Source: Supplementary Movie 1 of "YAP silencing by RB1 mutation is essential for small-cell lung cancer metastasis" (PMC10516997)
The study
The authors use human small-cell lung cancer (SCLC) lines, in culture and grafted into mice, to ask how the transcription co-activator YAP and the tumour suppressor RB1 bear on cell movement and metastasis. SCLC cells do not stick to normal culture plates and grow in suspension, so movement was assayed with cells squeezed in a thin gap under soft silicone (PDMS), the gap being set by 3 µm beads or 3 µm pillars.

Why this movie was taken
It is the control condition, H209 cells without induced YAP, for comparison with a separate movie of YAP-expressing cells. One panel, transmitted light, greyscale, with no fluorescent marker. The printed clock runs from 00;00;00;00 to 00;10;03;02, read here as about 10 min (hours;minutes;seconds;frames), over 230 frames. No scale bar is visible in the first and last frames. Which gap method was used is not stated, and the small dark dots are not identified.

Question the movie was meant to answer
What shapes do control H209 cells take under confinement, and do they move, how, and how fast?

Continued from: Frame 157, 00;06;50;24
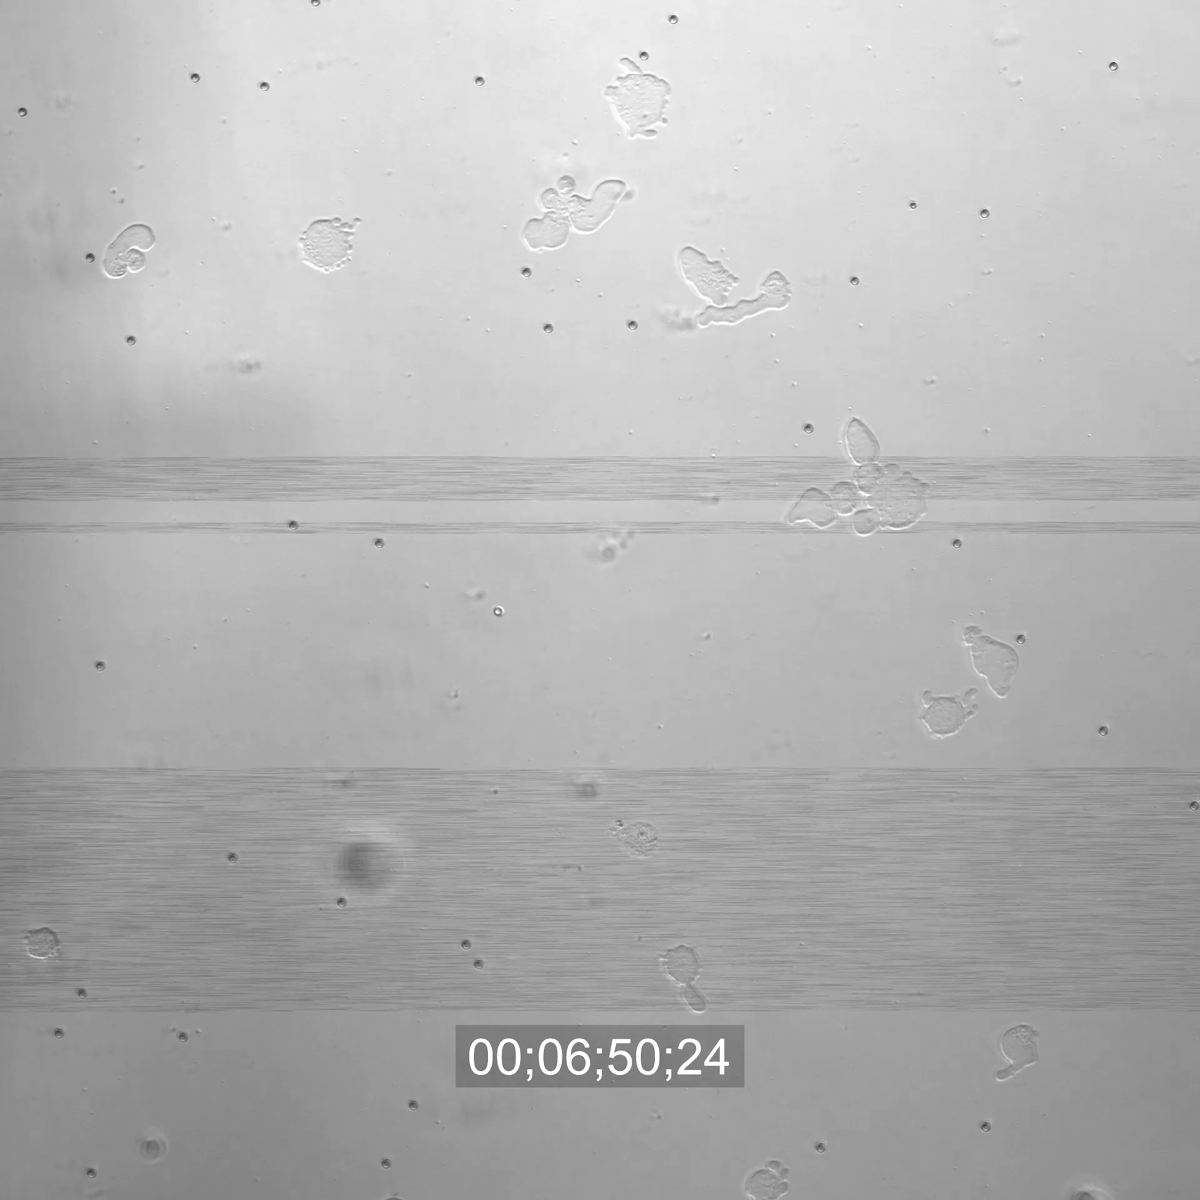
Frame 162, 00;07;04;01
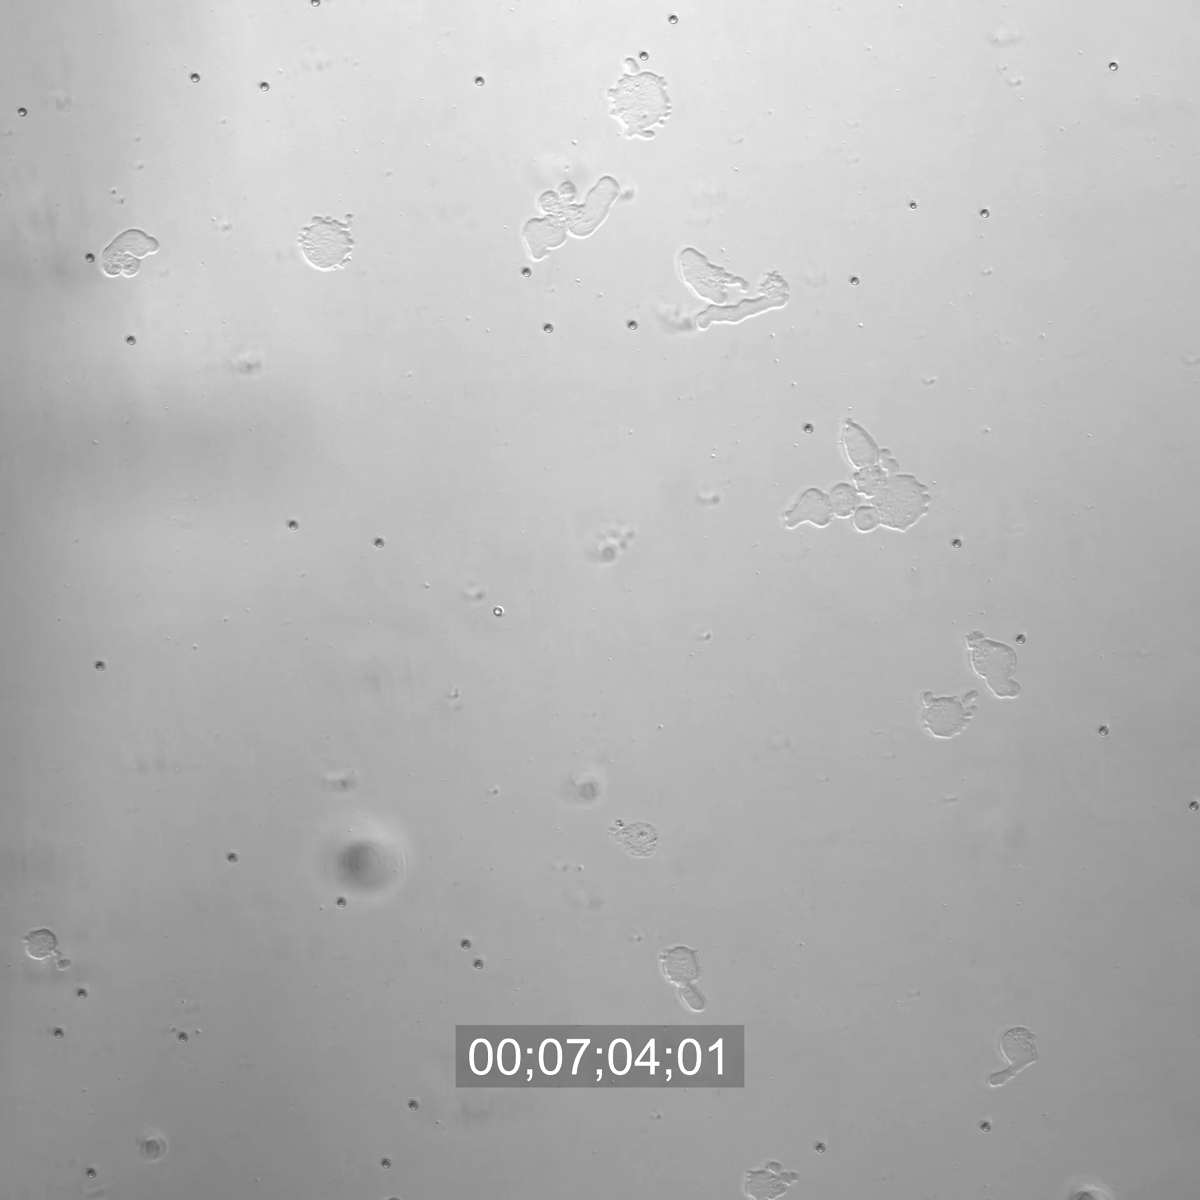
The migrators again split protrusion from retraction, and two are still re-aiming. In 13 s the lower-right cell lengthens its angled lobe by about 3 µm (if the dots are 3 µm beads) while its body stays put, so cytoplasm is probably entering this outlet before the rear contracts. The far-right cell converts its narrow tip into a blunt, off-axis lobe as its rear knob draws in about 2 µm. The upper-left cell straightens its hooked front into a broad sideways lobe and becomes bumpier behind, with little net travel.

The small roundish cell at the left edge pushes out a thin-necked bleb about 4–5 µm long, from the same flank as its necked bleb at about 2:00. It appears within a few seconds, as expected if cortex yields locally under pressure, and the body again does not follow; that flank may be a lasting weak spot. In the pair, the right-hand cell shrinks its bumpy rear while its arm tip barely advances, consistent with rear contraction.

The roundish cell near the upper-left migrator keeps a cluster of blebs on one side, becomes smooth on the opposite side, and again does not travel. The cell near the clock and the granular cell hardly change.

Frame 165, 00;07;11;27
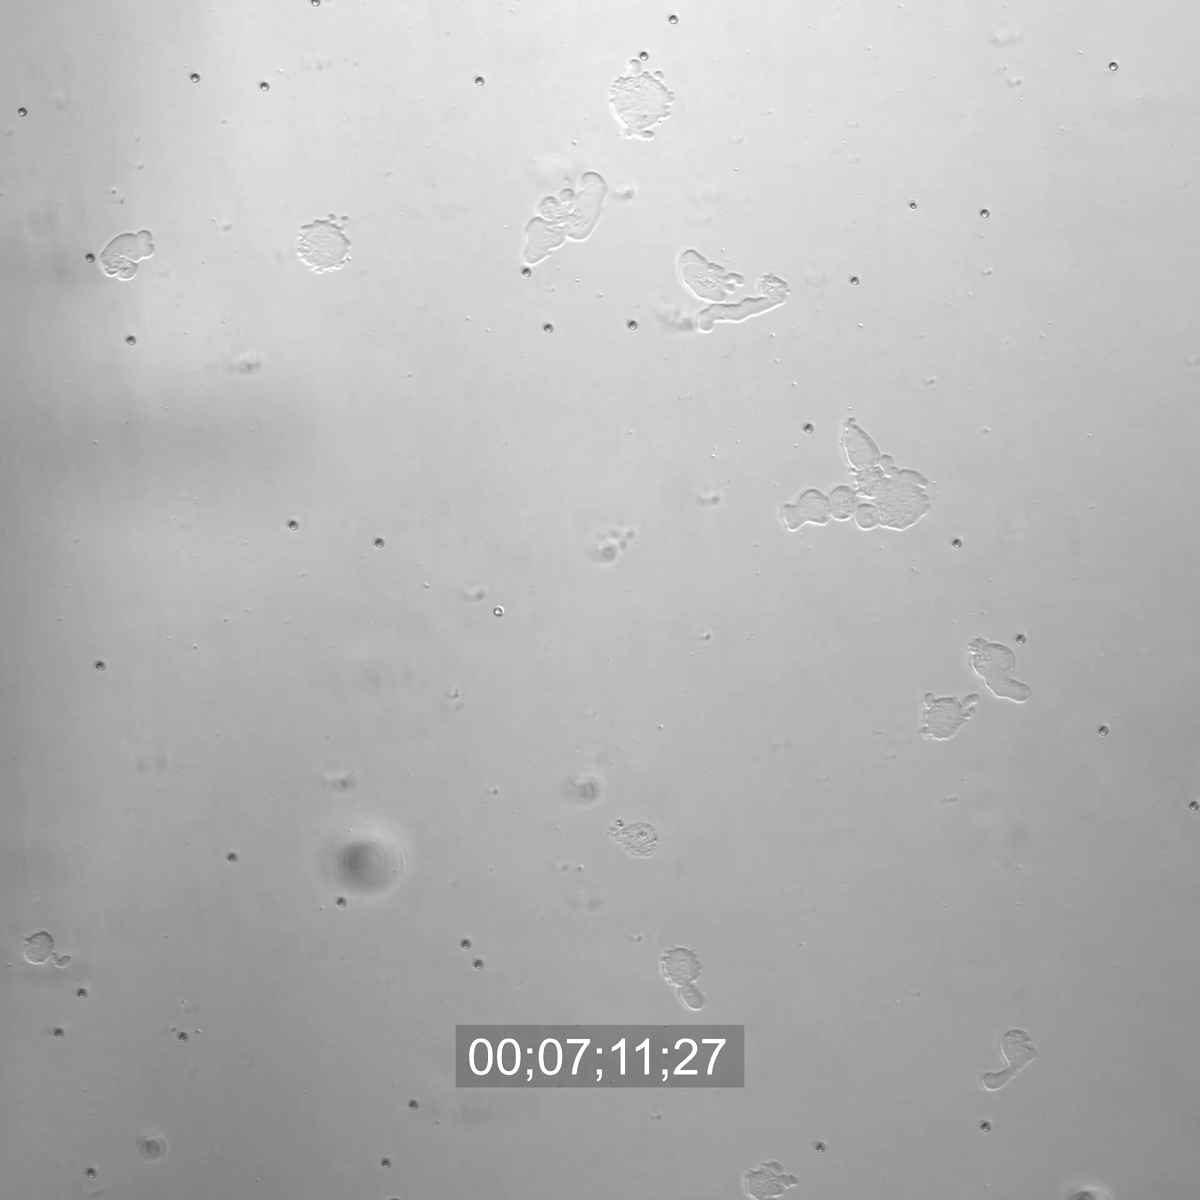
The far-right migrator makes its recently blunt, off-axis lobe its new front, so its turn has become forward travel. Over 8 s the lobe lengthens by about 5 µm into a smooth finger, mostly in the last few seconds, while the rear follows by about 2 µm (if the dots are 3 µm beads). Probably cytoplasm is filling a fresh outlet faster than the rear can contract. The lower-right cell advances its angled lobe about 2 µm and swells its tip as its body narrows, so filling is starting to draw on the body.

The upper-left migrator stalls: it trades its broad front for a small, necked lobe and pulls back slightly, perhaps as cortex re-forms around the larger bleb.

The lobed group in the top cluster shifts a few micrometres, extending a tapered end to a neighbouring dot as its long lobe swings and follows. In the right-hand cluster, the outermost cell grows a terminal knob. The cell near the clock tightens the neck behind its lobe without travelling, and the roundish cells still bleb in place.

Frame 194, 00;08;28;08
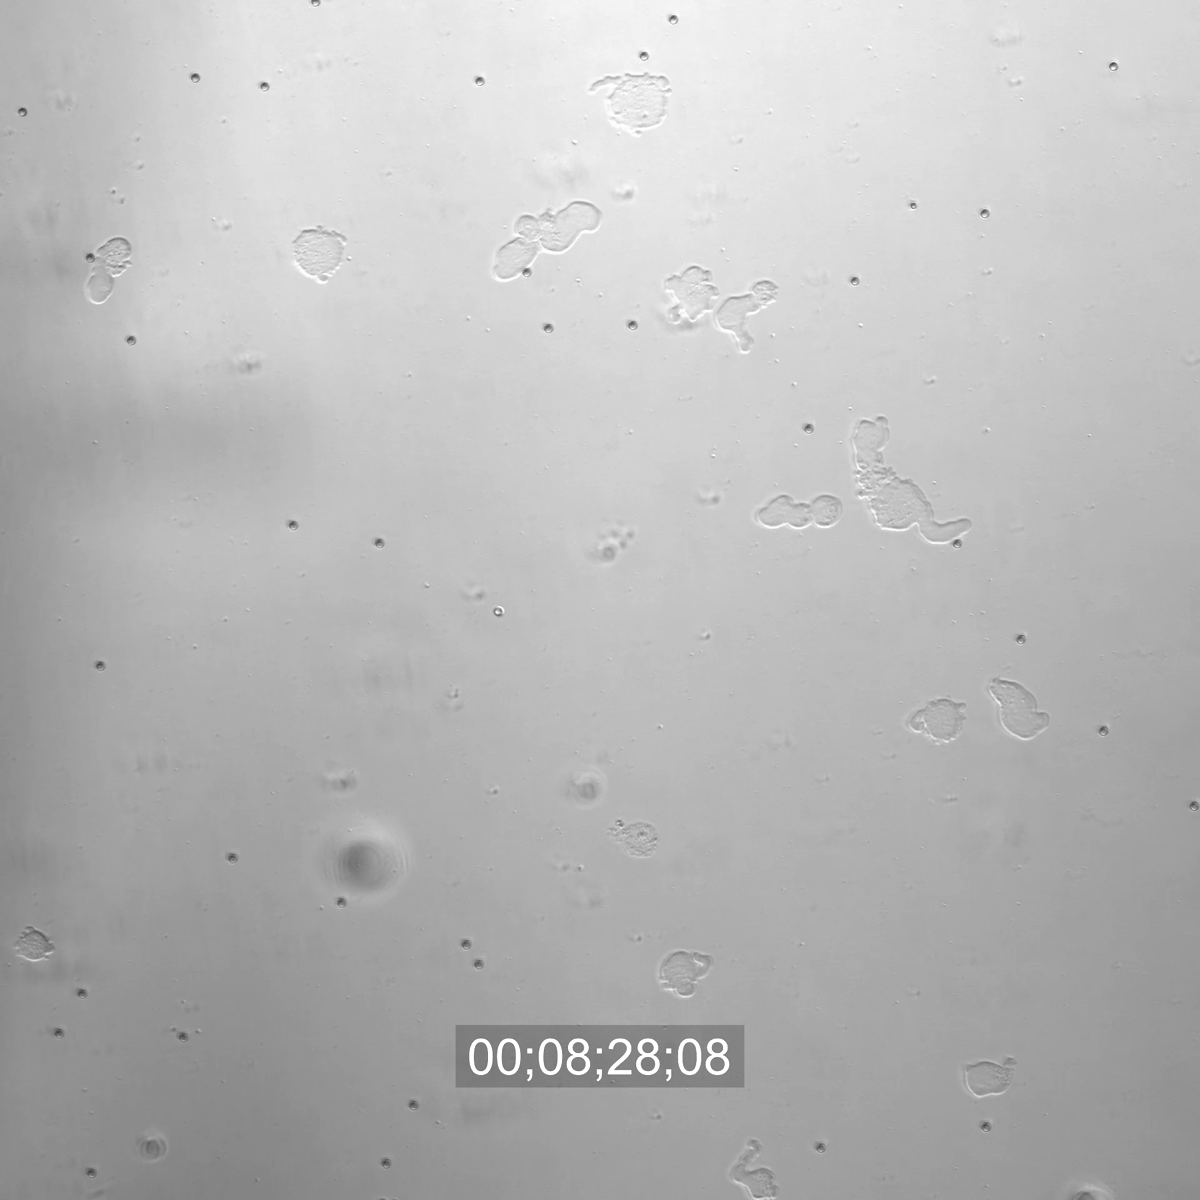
The migrators convert earlier protrusions into travel, or abandon them. The lower-right cell transfers its body into its angled lobe, leaving a small rear knob: the rear moves about 8–9 µm in 76 s and the front a little less (if the dots are 3 µm beads). The far-right cell absorbs its finger into a broad front and travels about 10–12 µm (8–9 µm/min). The upper-left cell ends its stall by nearly reversing: it resorbs its necked lobe and, in the last half-minute, swells a new one on the opposite side, which points along its original course. Probably the weakest cortex has switched poles.

In the right-hand cluster, the two-lobed outer cell, the same smaller lobed cell that slid down beside the elongated one, breaks contact and glides away, while the large cell extends a long arm on the opposite side.

Cells without a lasting outlet stay put. The left-edge cell holds its thin-necked bleb past 13 s but withdraws it within 26 s, and the cell near the clock shrinks its large lobe to a small bud while opening a second outlet on another flank; old cortex has probably re-formed and contracted in both. The right-hand cell of the pair shortens its arm and branches, undoing its start toward migration.

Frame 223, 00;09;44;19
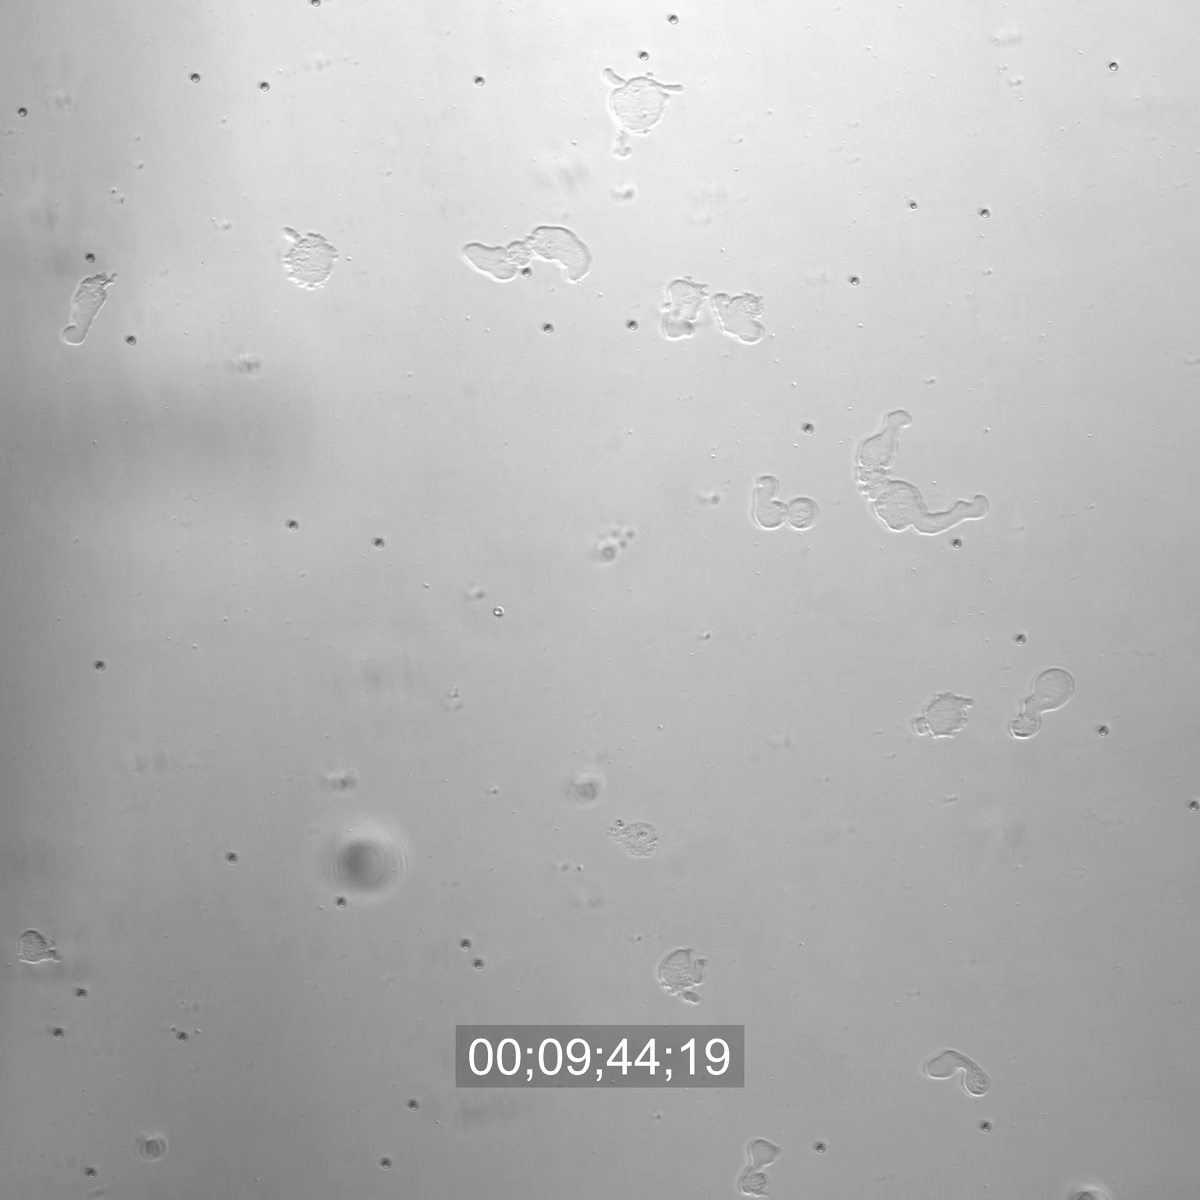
The upper-left cell has truly reversed the hooked front of its stall and so regains its original course: its new lobe takes in most of the old body within about 40 s, the bumpy former front shrinks to a ragged tail, and the cell then elongates and rounds a fresh tip. Front and rear each travel about 11–15 µm in 76 s (9–12 µm/min if the dots are 3 µm beads). Migration therefore resumes at its earlier pace once a new pole dominates, probably with cortical flow reoriented.

The far-right cell turns by more than a right angle: a necked lobe opens at the side of its front, swings back in the direction the cell came from and takes in most of the body, leaving a rear knob, with a net shift of only about 7–8 µm. The lower-right cell advances about 9–12 µm as a curved cell. The detached two-lobed cell turns its front sharply while its rear follows.

Competing outlets again fail to carry bodies. The top round cell grows three arms and the right-hand cluster lengthens opposing ones, yet neither travels. The pair's right-hand cell retracts its branches into a compact, lobed body, probably as its cortex contracts.

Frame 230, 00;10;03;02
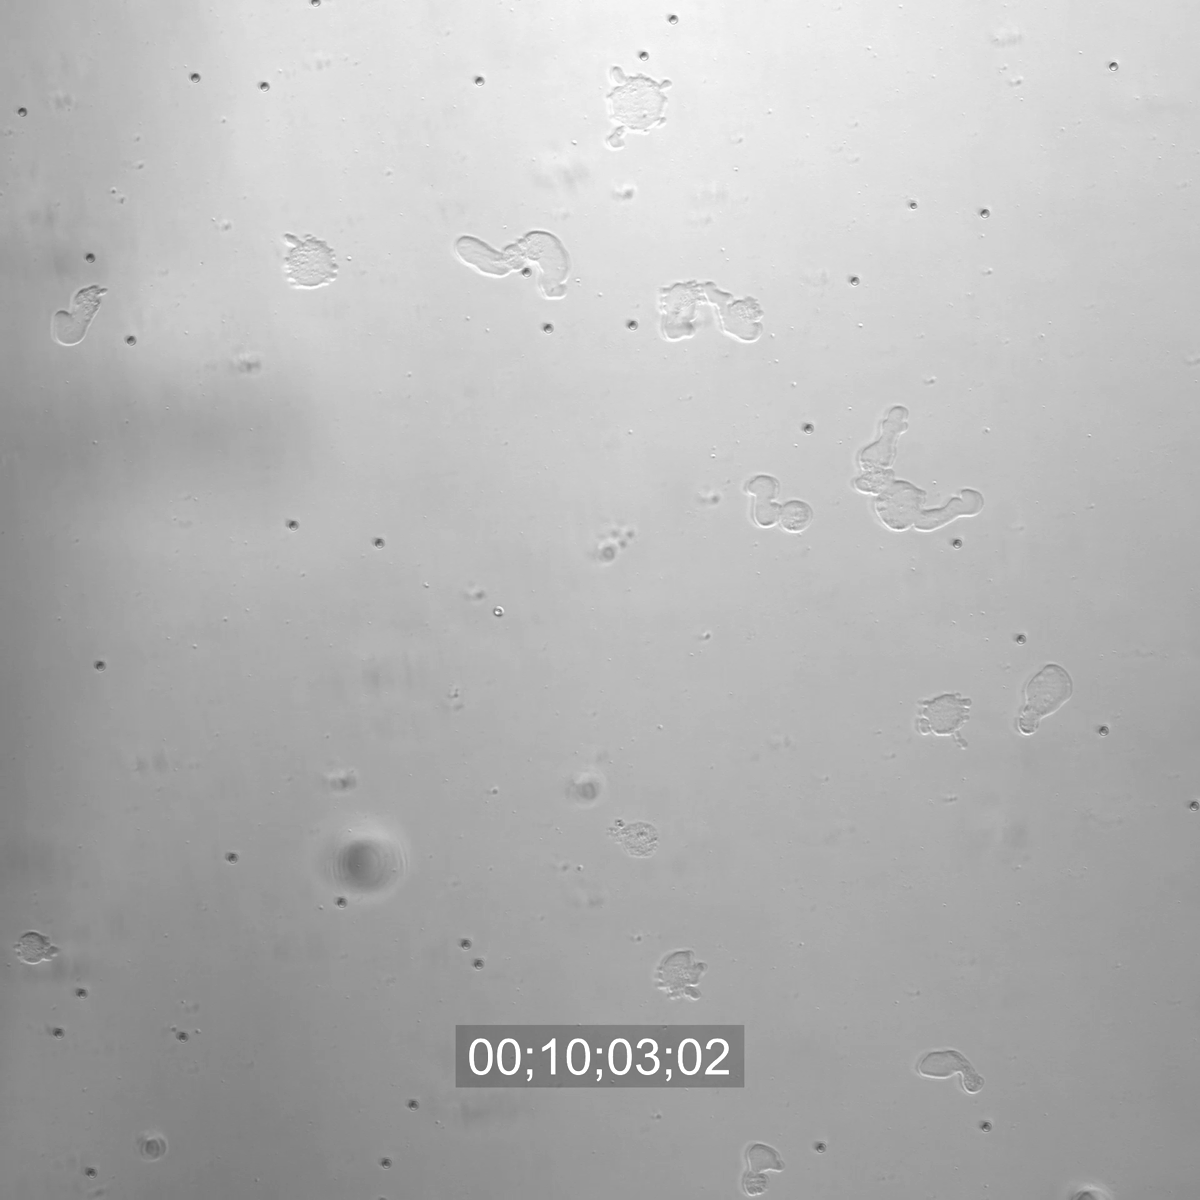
Control H209 cells end as they began: some blebs capture the cell contents and carry the cell, while others are withdrawn in place. In 18 s the upper-left migrator swells its front sideways and pulls its tail in by about 4 µm (if the dots are 3 µm beads). The lower-right cell fills its front as its curved rear thins, gaining about 3 µm. The far-right cell mainly absorbs its neck and rear knob. The detached two-lobed cell pinches out a new tip lobe and tows its round rear about 2 µm.

The top round cell shortens all three arms into stubs without moving, probably as cortex rebuilds and contracts. The right-hand cell of the pair extends an arm back to its neighbour.

Without induced YAP, then, several cells migrate at roughly 8–12 µm/min when one outlet dominates, but re-aim often; many others only bleb. Contractility-driven flow with wall friction fits this, but neither was measured here.

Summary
Confined, weakly attached H209 cells push out smooth rounded protrusions within seconds and pull many back. This fits blebbing: contractile cortex pressurises the cytoplasm, membrane yields locally, and rebuilt cortex contracts. Actin, myosin and pressure were not seen here. In a companion movie of a control cell with labelled F-actin, the label stays at the trailing pole while the pale front lobe repeatedly turns.

When one protrusion dominates, it fills as the body behind empties into a shrinking rear knob. The upper-left, far-right and lower-right cells all travel this way from the first minute or so. Fronts and rears often take turns to advance. The cells turn by opening a new lobe, as the far-right cell does at about 5:16–5:37 and again at 8:28–9:44, when it turns by more than a right angle. The upper-left cell starts a turn near 4:00 but abandons it, hooks its front back after 5:37, stalls near 7:10, and resumes its original course after swapping poles at about 8:00–9:00.

Bumpy cells, or cells with opposing arms, mostly stay put: the isolated roundish cell and the top round cell shift under 5 µm. Over the whole movie others creep roughly 7–15 µm and the pair about 20 µm (if the dots are 3 µm beads), so "in place" was slightly too strong. The left-edge cell puts out necked blebs from the same flank three times without following them. The granular cell hardly changes.

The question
The movie answers partly. The shapes are clear: evenly bumpy rounded cells; lobed, dumbbell or elongated polarised cells; and cells with several arms. Some cells clearly move, by filling a front lobe and drawing in the rear (0:28–1:32, 5:29–5:37, 8:28–9:44). The three main migrators end about 65–80 µm from their starts, or 6.5–8 µm/min net; the lobed top group ends about 55 µm away and the smaller lobed cell, which leaves the right-hand cluster, about 40 µm. Over persistent stretches the main migrators reach 8–13 µm/min. The dots shift less than 1 µm, so field drift does not explain this. For comparison, confined stable-bleb zebrafish cells average about 17 µm/min (PMC4328143).

Speeds depend on the dots being 3 µm beads and on the printed clock. Images are renewed only about every 5 s, so faster bleb steps are missed. Force, adhesion and cortical flow are not measured, and this movie alone cannot show YAP's effect.

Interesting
1. Most travelling cells, including the lobed top group and several slow creepers, end displaced toward the lower left or downward. A gap slope, a chemical gradient or slow fluid flow could bias them. The shared direction comes from few cells, and the far-right cell heads back the other way late on; the cause is unknown, and flow could inflate speeds. Test: rotate the chamber, add free tracer particles and map gap height.

2. The upper-left cell stalls, then restarts from a nearly opposite pole, and the far-right cell later turns sharply. Polarity may be a reversible cortical state rather than a fixed axis. I am confident of the swap, not its cause. Test: in reversing cells, image actin, myosin II and ezrin together to see whether the actin-rich rear moves first, or trigger RhoA locally at the rear.

3. Neighbours under the same roof differ: some migrate, others only bleb. Size, local compression, cell cycle or contractility might set this. The difference is clear; the cause is a guess. Test: measure cell volume and gap height per cell, vary the gap, and titrate ROCK or myosin inhibitors.

